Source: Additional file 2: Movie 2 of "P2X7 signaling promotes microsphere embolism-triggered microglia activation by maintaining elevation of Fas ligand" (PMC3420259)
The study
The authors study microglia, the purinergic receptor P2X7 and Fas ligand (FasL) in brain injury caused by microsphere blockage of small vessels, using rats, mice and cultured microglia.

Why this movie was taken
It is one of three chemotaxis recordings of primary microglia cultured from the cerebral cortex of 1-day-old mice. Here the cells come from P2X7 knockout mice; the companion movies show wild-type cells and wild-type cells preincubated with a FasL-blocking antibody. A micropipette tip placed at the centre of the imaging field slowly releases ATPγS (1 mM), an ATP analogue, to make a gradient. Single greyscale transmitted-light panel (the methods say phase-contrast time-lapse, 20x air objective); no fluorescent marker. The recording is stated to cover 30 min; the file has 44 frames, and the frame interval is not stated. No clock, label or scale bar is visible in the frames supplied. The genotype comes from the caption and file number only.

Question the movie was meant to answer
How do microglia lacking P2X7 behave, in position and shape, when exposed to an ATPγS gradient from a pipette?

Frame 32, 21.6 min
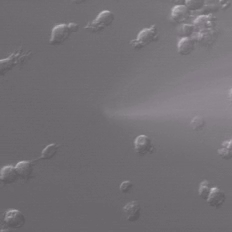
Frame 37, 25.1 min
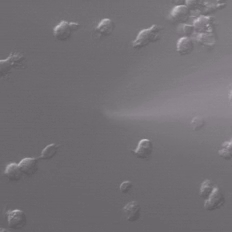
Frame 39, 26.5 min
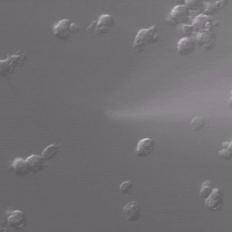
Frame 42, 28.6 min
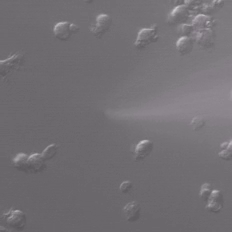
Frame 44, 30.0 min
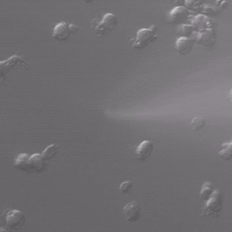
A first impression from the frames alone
After about 20 min of rest, a cell doublet travels along a thin strand to a stationary partner and stops at contact. Seen: the strand persists with little change for most of the movie. From about 20-21 min both round bodies advance together, keep their mutual contact, shorten the strand to a narrow junction and stall against the oval cell, which does not move. This is the largest advance in the field, and the front cell ruffles on its flank, not along the strand, just before it starts. Inference: the strand may be a contractile tether, an adhesive track, or a process of the oval cell, which also has a fine filament at its far end roughly in line with the strand. Cells reported to lack P2X7 could then travel by a mechanical or contact cue when the ATPγS gradient does not guide them. The direction is also roughly tipward, so chemotaxis is not excluded.

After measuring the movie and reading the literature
Two joined microglia close on a motionless body
In one dish of brain immune cells said to lack P2X7, one joined pair jostled for about 20 minutes, then moved about one cell diameter along a thin straight strand until the front cell touched a motionless oval body; because the strand also points roughly at the ATP-analogue pipette, the movie cannot tell whether the strand or the chemical guided the cells.

What would decide the cause was not done and cannot be done here: no label, no cutting, no viability test, no displaced source. The event is one linked pair in one of three movies.

The event itself is real. Two touching microglia at the left are joined by a thin straight strand to an oval body. For about 22 min the front cell shifts back and forth by a few pixels and changes from a spindle to a sphere; it is not at rest. From frame 33 it moves along the strand and meets the oval at frame 38. The rear cell follows and closes up until frame 41 while the pair rotates. Stage drift is at most 1.35 px, and nothing outside the doublet jumps at the same time.

The partner is informative. Its frame-to-frame change, scaled to its contrast, is 0.15, against 0.13-0.14 in three debris-like bodies and 0.42-0.58 in four live cells. It is better described as an inert body than as a migrating partner, although a correlation over the movie does not separate it from one live cell, and stillness does not prove death. It shifts by only about 0.4 px as the doublet arrives.

The strand stays straight while its length changes both ways, as would a process taken in at its base or an elastic tether. The spindle shape at the start and the ruffling flank slightly favour active crawling behind an anchored process. But strand contrast rises from frame 34, which contraction could also give, and the cell's taper confounds that measurement. Ownership of the strand is unknown.

The contrast with chemotaxis cannot be tested. The strand lies at 25-34 degrees and the tip at 33 degrees from the front cell; travel at 22-41 degrees fits either. Five of six tracked unlinked cells change by -2.6 to +3.2 px tipward, so the doublet is the clear tipward mover; the sixth jumps a similar distance away from the tip without a linked target.

Neither companion movie holds a comparable pair, so P2X7 dependence is untested. The paper reports no significant chemotactic response and never mentions the event, though Figure 6B happens to show the trio, unmarked, just before contact; Figures 4 and 5 show other assays. Bridges that shorten until somas meet are described in medaka pituitary cells, and thin connections between cultured microglia are known. What is left as new is one microglial example, a modest case of familiar behaviour.

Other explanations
1) Late chemotaxis to ATPgammaS, strand incidental (about 25%). For: the tip lies at 33 degrees from the front cell, the strand at 25-34 degrees, so the cues nearly coincide; microglia have other ATP receptors (P2Y12, abstracts). Travel was 22-24 degrees to f38 and 41 degrees overall to f40, which brackets both and does not discriminate at a 1-2 px error. Against: the 6 other tracked cells, some nearer the tip, end with a net gain of 3.2 px or less (one had a transient 7.0 px). Stopping at the oval may be simple blocking. 
2) Contractile tether or nanotube-like bridge drawing the cells together (about 18%). For: straight strand, shortening to contact, contrast rise from f34, rear cell carried along. Against: the oval is not drawn toward the doublet; its only shift is about 0.4 px downward. A firmly stuck oval would not move either. The contrast rise is confounded by the cell's taper. 
3) Adhesive track: old retraction fibre or process of the oval followed by contact guidance (about 10%). For: the oval's far filament is in line; wild-type cells leave fixed fibres. Against: none of those fibres is seen being followed. 
4) Drift, flow or frame artefact (under 2%). Against: debris tracking and frame-difference check.

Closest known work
Nearest opened: PMC7842944. Cultured medaka Lh pituitary cells joined by straight bridges; 50% of 16 bridged pairs shortened until the somas met over 17 h, and the authors suggest the bridge helps draw cells together. Same: a straight strand that follows movements, shortens and ends in soma contact. Different: cell type, live homotypic partners, hours not minutes, no gradient, no pair moving as a unit. Left as new: one microglial doublet doing this toward an inert body within minutes, mechanism unknown. 
PMC8527836 (opened, keyword passages): cultured microglia form F-actin intercellular connections that carry alpha-synuclein. Same: cell type, thin connections. Different: cargo transfer, no body travel in the passages read. 
PMC5788888 (opened, keyword passages): review, myeloid nanotubes form by protrusion or by cells separating. Different: no shortening to contact in the passages read. 
PMC3420259 (source, opened): same movie, event not reported. 
PMC11790904 and PMC3522601 (abstracts only): soma translocation in neurons and Schwann cells, a lead only. Nine searches gave no report of a microglial doublet doing this.

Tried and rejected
Automatic segmentation merged the two cells; replaced by edge positions and circle fits. The first cell tracking used a wrong tip position and let the oval track jump to the doublet; not used, repeated in a check with the tip at (108,114). Wild-type tracks in a check switch between neighbours; distances not used. Strand-angle fits at f36 and f38 are affected by the approaching cell; not used. Travel direction as a test of strand against tip: no discrimination. Rejected: drift or dropped frame; 20 min of rest and both bodies stopping at contact; the oval as an active migrating partner. My earlier statements that the strand does not thicken and that live cells differ five- to six-fold are withdrawn: contrast rises from f34 and the normalised gap is 3-4-fold.

